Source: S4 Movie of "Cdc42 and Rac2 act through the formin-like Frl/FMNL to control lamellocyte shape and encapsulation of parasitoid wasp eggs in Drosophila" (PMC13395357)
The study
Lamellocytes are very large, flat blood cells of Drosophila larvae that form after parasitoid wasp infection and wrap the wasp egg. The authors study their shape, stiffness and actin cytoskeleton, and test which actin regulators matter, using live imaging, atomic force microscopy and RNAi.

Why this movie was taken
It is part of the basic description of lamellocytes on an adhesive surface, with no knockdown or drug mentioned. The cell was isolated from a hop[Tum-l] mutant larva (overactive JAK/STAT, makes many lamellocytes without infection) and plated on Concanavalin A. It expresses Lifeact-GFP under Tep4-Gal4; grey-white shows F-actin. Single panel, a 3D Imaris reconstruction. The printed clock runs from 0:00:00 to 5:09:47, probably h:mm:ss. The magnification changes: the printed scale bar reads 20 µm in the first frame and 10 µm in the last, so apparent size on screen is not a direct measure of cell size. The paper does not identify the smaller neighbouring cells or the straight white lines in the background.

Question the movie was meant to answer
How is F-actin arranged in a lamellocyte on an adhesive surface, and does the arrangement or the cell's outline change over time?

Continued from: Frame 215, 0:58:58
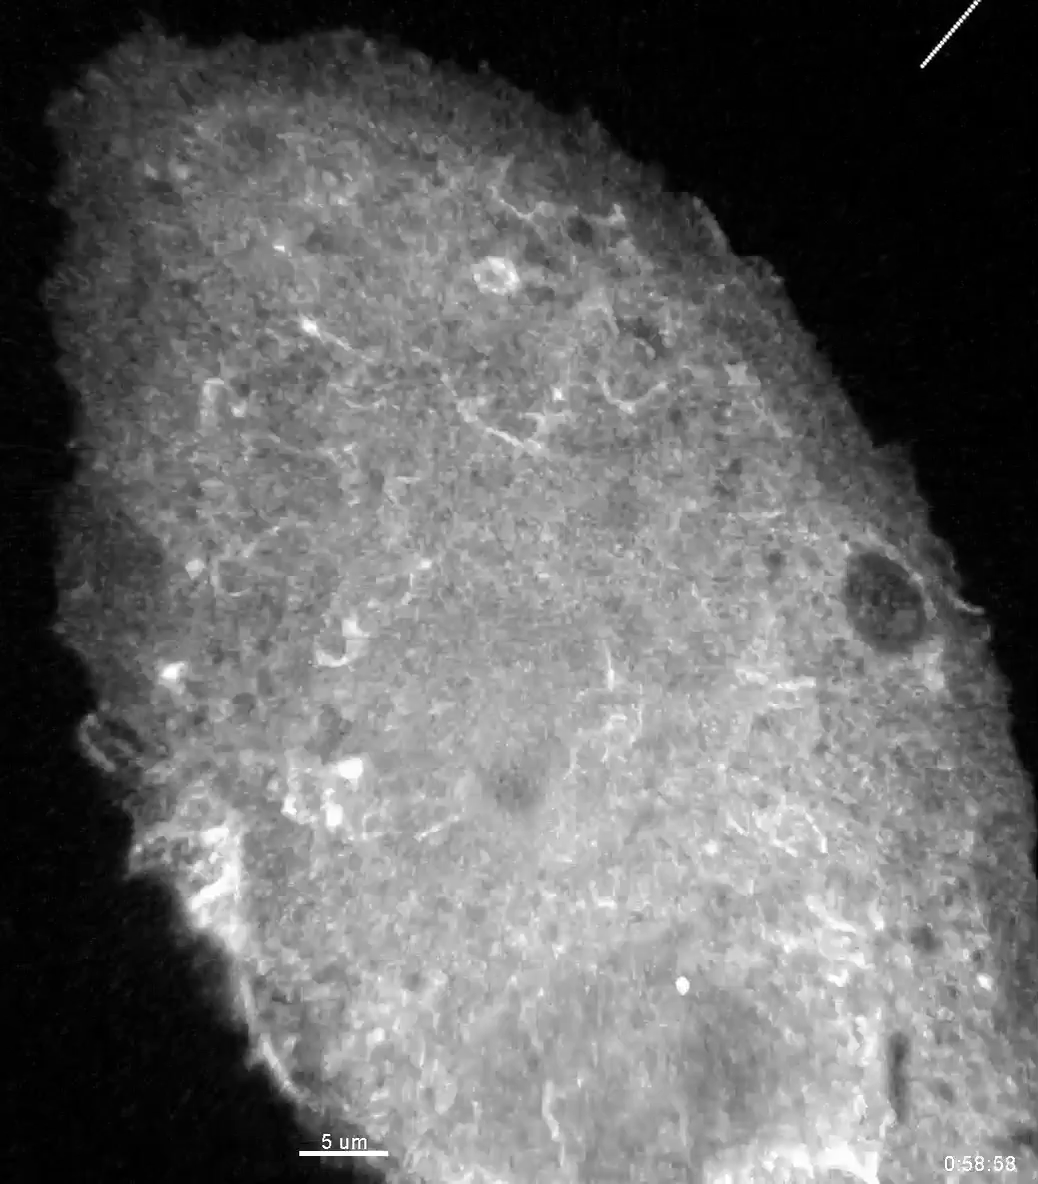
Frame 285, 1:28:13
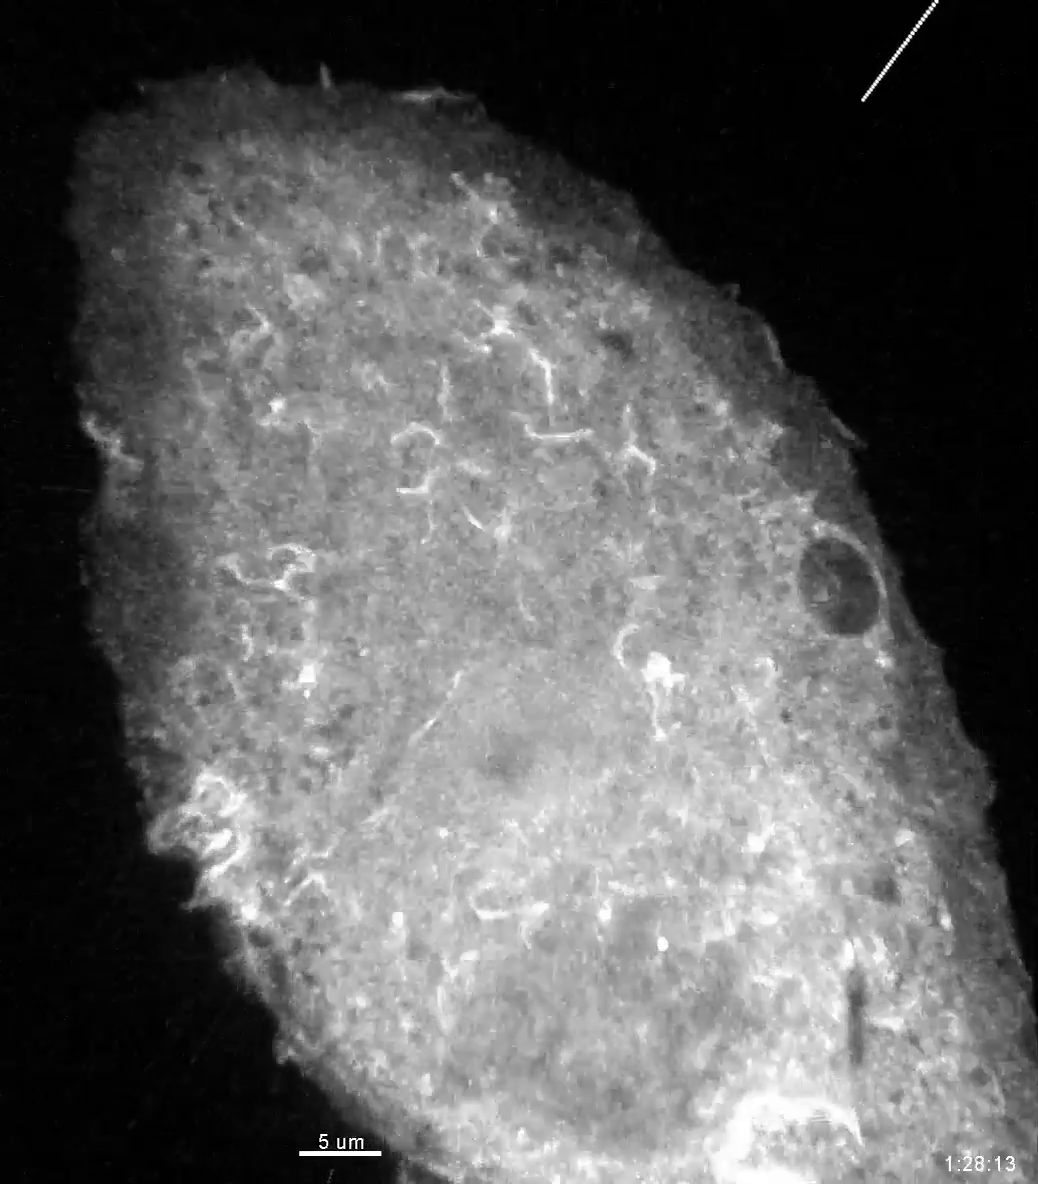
The lamellocyte holds an arch-shaped F-actin structure beside the slit for the whole of these 29 minutes, while it remakes its smaller strands. The arch, about 8 to 9 µm across, bends into a hook by 1:18 and thickens along the side toward the presumed nucleus by 1:28. A site that keeps assembling actin, or a fold held up from the surface, would both last this long; most other strands do not.

The footprint stays the same within about 2 µm. The oval, slit and compact focus hold their spacing (oval to focus about 24 µm), and the focus remains about 61 µm from the far end's corner. Against these landmarks, the small ring and hollow marginal loop are gone within 5 to 10 minutes. An arc bordering the presumed perinuclear patch appears by about 1:04, lengthens in place to roughly 10 µm, then breaks up by 1:23. Local bundle growth or a lengthening cortical fold would both do this.

The flank ruffle curls into nested loops without advancing, but the smooth rim next to it is lost. It was therefore not a permanent tension cable. From about 1:18 a dim fringe is more sharply set off from the dense mesh, which suggests better-defined lamella, though focus may contribute. The oval's rim is now clearer, somewhat favouring a vacuole over a gap.

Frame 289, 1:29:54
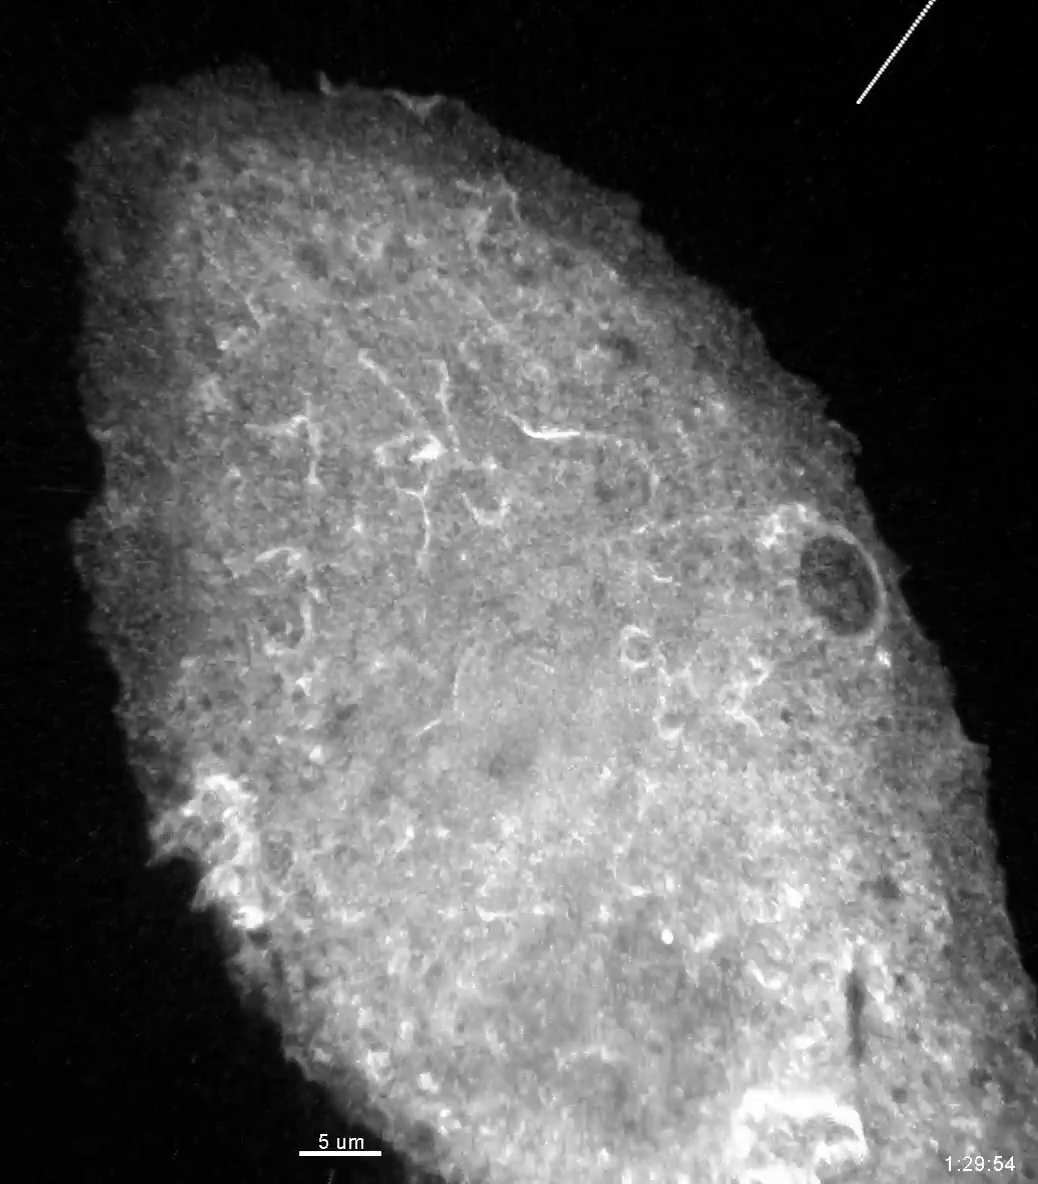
The lamellocyte remakes parts of its cortex in under two minutes, while its footprint and the large actin-rich arch beside the slit hold. An actin-rich clump with a tail, inward of the oval, is gone by the next image, about a minute later. It stays absent when the whole sheet, briefly dimmer, regains its signal, so this is a local loss: rapid disassembly, or a fold that flattened. The hook beside it becomes a closed ring about 2 µm across, perhaps a small circular ruffle or actin around a vesicle.

Neighbouring strands behave independently. In mid-sheet, one angular strand vanishes and a straight one of about 5 µm appears, while the strand between them persists, with its end reshaped. This argues against a cell-wide contraction and favours local control of assembly or folding.

At the margin, the flank ruffle's nested loops merge into thicker bands without advancing, and several small edge folds on the opposite flank are lost. The oval, slit and compact focus stay in place.

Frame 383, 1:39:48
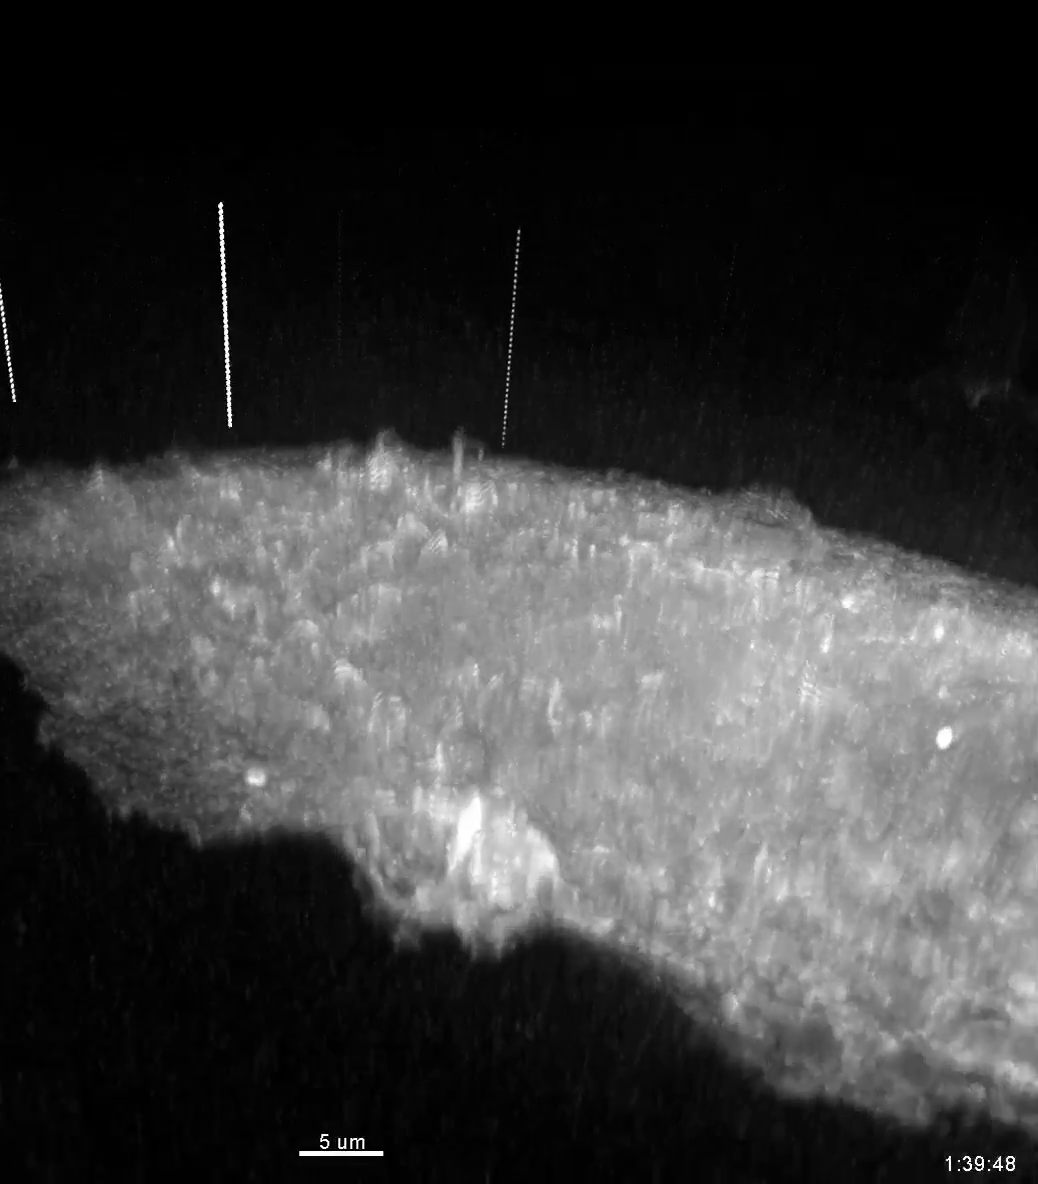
The lamellocyte closes the F-actin arch beside the slit into a nearly complete ring, about 9 by 5 µm, by 1:35. Its wall stays actin-rich for at least four more minutes, and one or two short bars project into its dim centre. A circular ruffle is a likely reading; in other cells, such rings are upright membrane folds on the upper surface and can precede uptake of fluid [PMC5481797]. A membrane fold around an attached object would look similar, and nothing here reports uptake.

The rest of the cortex keeps turning over within a spread outline: the straight mid-sheet strand and most neighbours are replaced by other arcs and branches by about 1:36 and rearranged again by 1:39:48. The oval, slit and compact focus persist, and a new compact focus appears near the ruffled flank, possibly a small actin patch.

The clock then stops and the reconstruction is tilted, which carries the ring out of view, so the apparent flattening is not cell contraction. In this oblique view, many strands rise as short upright ridges, some breaking the cell's profile, while the compact focus lengthens only slightly. This favours raised folds or ruffles over flat bundles, although axial blur exaggerates height. The flank ruffle forms a tall mound, which probably explains why it churns without advancing. A low bump where the oval lay mildly supports a vacuole.

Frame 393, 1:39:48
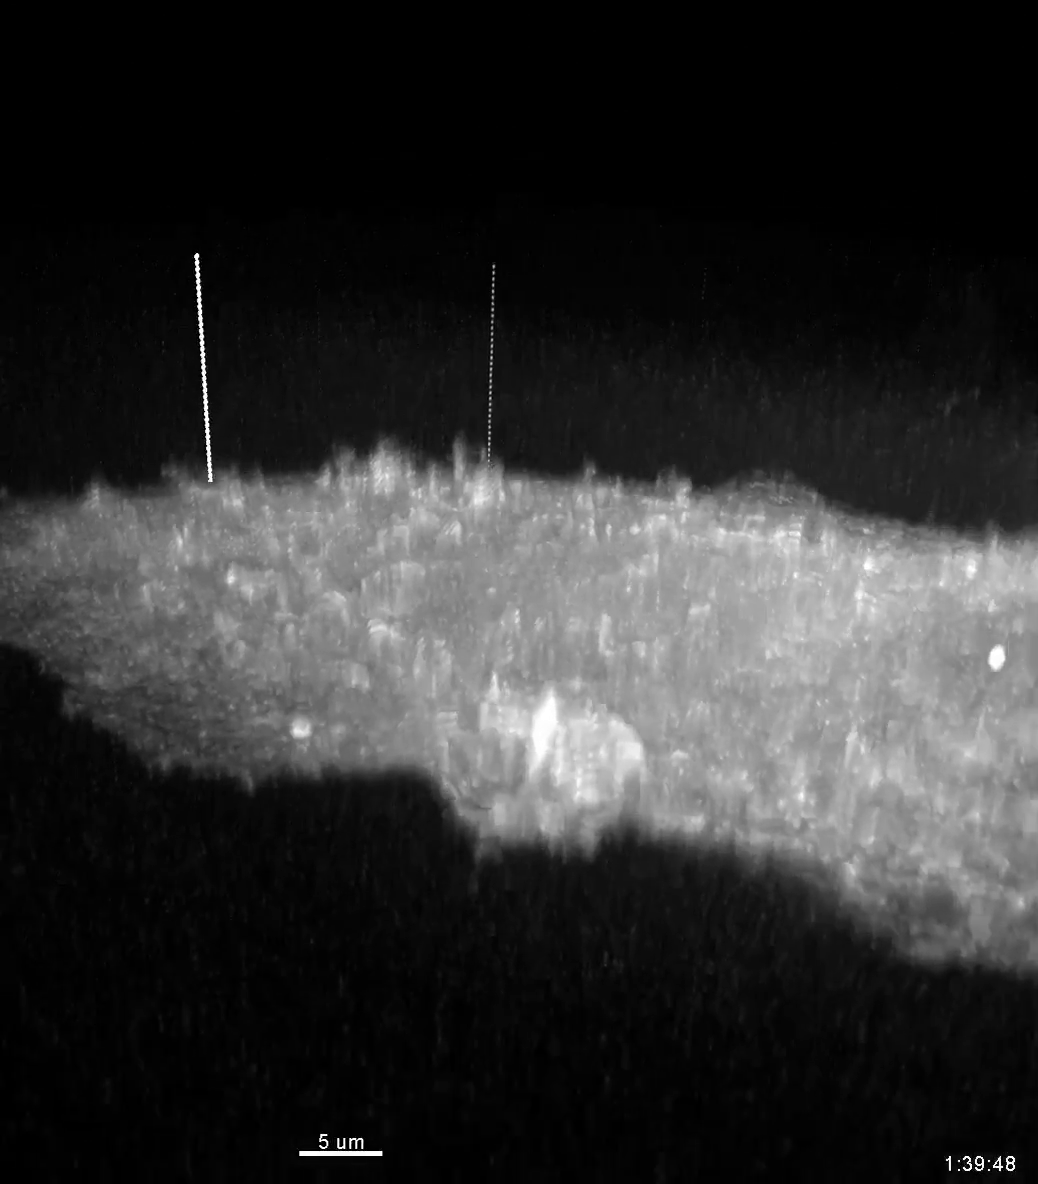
The lamellocyte has not changed: the clock stays at 1:39:48 and only the viewing angle drops further, so the thinner profile is not contraction. The lower view strengthens the case that many F-actin strands are raised folds. More of them now break the far profile, as separate spikes up to about 2 µm tall, while the compact focus is only about 1 by 1.6 µm. These heights are still upper limits, because similar streaks hang below the near margin at the ruffle, where axial blur is the likelier cause.

Relief is uneven. The flank ruffle is a steep mound containing an actin-rich upright sheet about 4 µm tall beside a rounded mass, consistent with membrane folding upward instead of advancing over the Concanavalin A. The neighbouring margin, near the newer focus, is finely granular with few ridges, so it is probably thinner and flatter. The low bump near the oval persists, still compatible with a vacuole.

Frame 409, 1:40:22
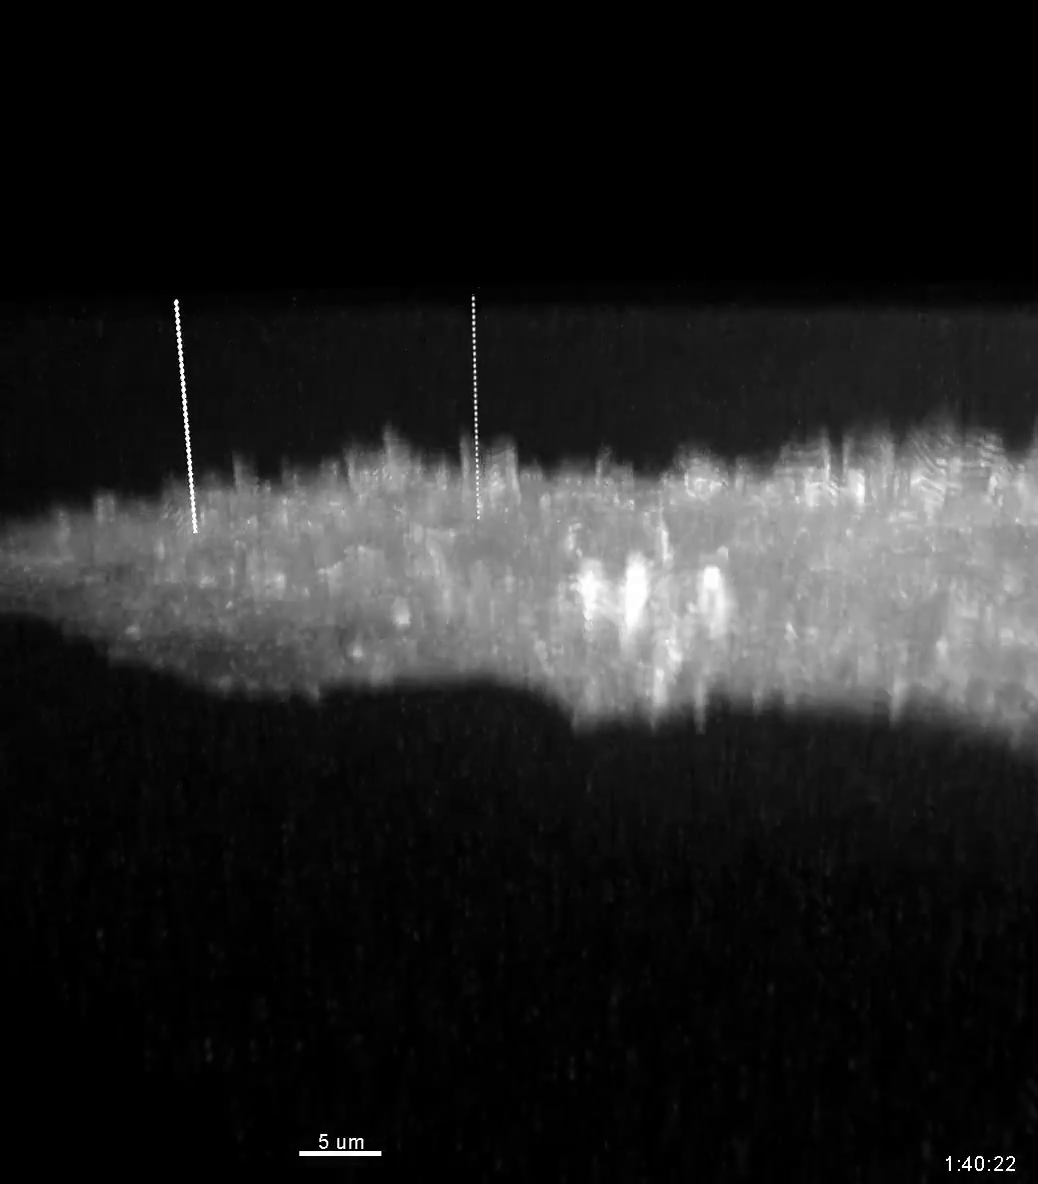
The lamellocyte's flank ruffle now reorganises between two neighbouring time points, about a minute apart at most, while the sheet around it holds. Until the clock restarts, only the viewing angle drops, and the upright actin-rich sheet and the rounded mass beside it persist. In the next time point the rounded mass loses its filled middle. The mound becomes three upright, actin-rich pieces spanning about 8 µm: one near the existing sheet, one on its far side, and one about where the mass had its outer edge. Actin may have been redistributed into separate membrane folds, or a hollow fold may have opened. The margin beneath keeps its notch, so this is vertical churning rather than advance.

Near the ruffle, the newer small focus dims roughly in place, while a second spot appears about 3 µm away. This could be a new actin patch or a moved one.

Ridges now line most of the far profile, so surface folding is widespread, not limited to the ruffle; their heights remain upper limits because of axial blur.

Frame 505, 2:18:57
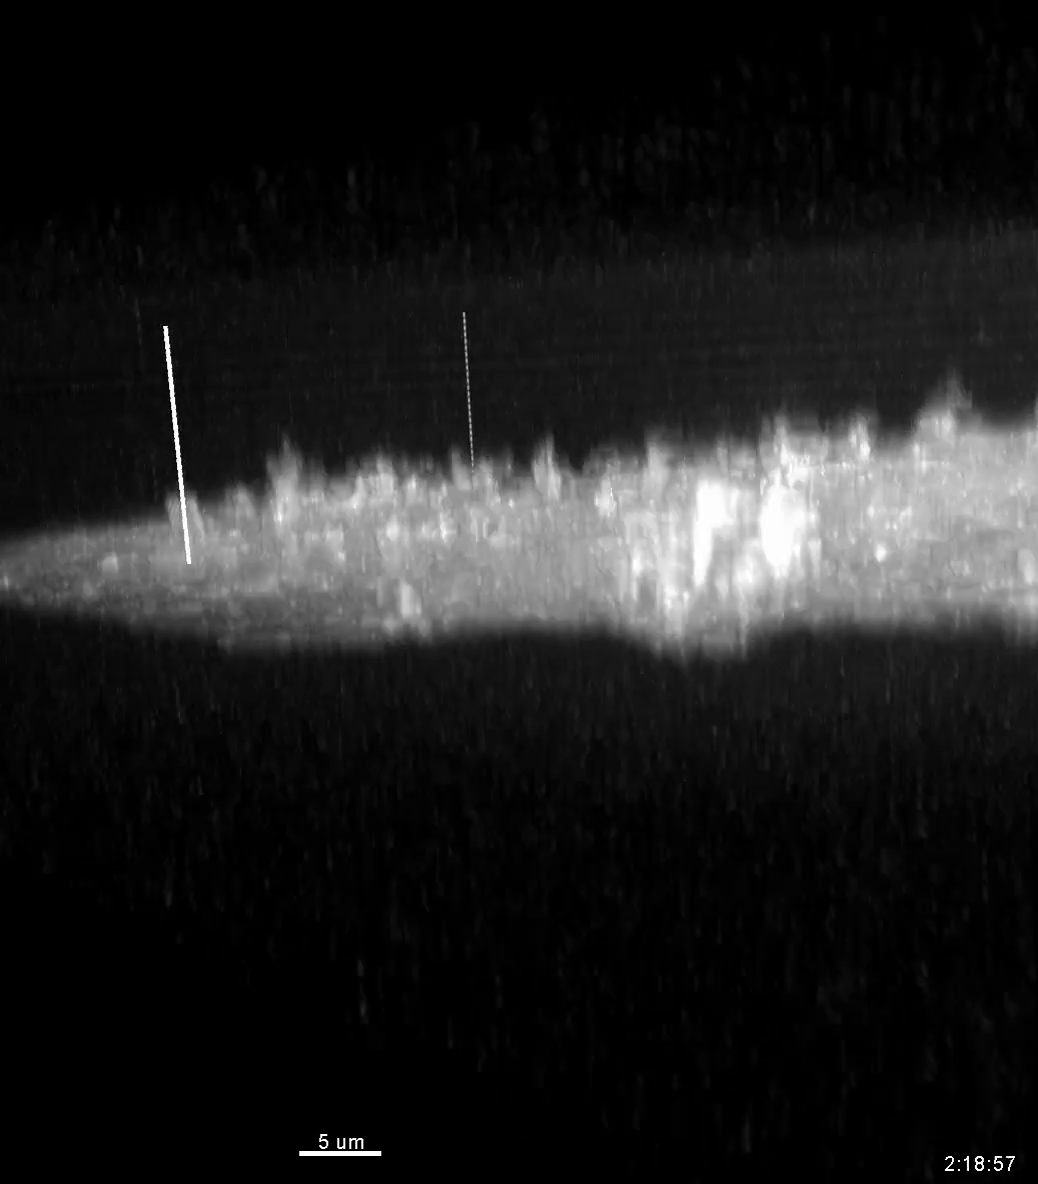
The lamellocyte takes its flank ruffle apart and rebuilds it while staying spread, so the ruffle behaves as a persistent site of F-actin assembly made of short-lived folds. The three upright pieces are still strong at about 1:47, then fade by 1:53 while the sheet around them does not dim with them, so this is a local loss. A tall fold stands on the ruffle's inner side at about 2:00, the group weakens again by 2:12, and two large actin-rich sheets, up to about 6 µm tall, dominate by 2:19. Repeated rounds of branched-actin assembly and fold collapse would probably do this, although folds turning edge-on could add to the brightness.

The ridges along the far profile are also rearranged within about six minutes, so dynamic folding extends across the upper surface.

The ruffle and the bulge beneath it shift several micrometres relative to the background lines, but the view is turning, so this does not establish migration.

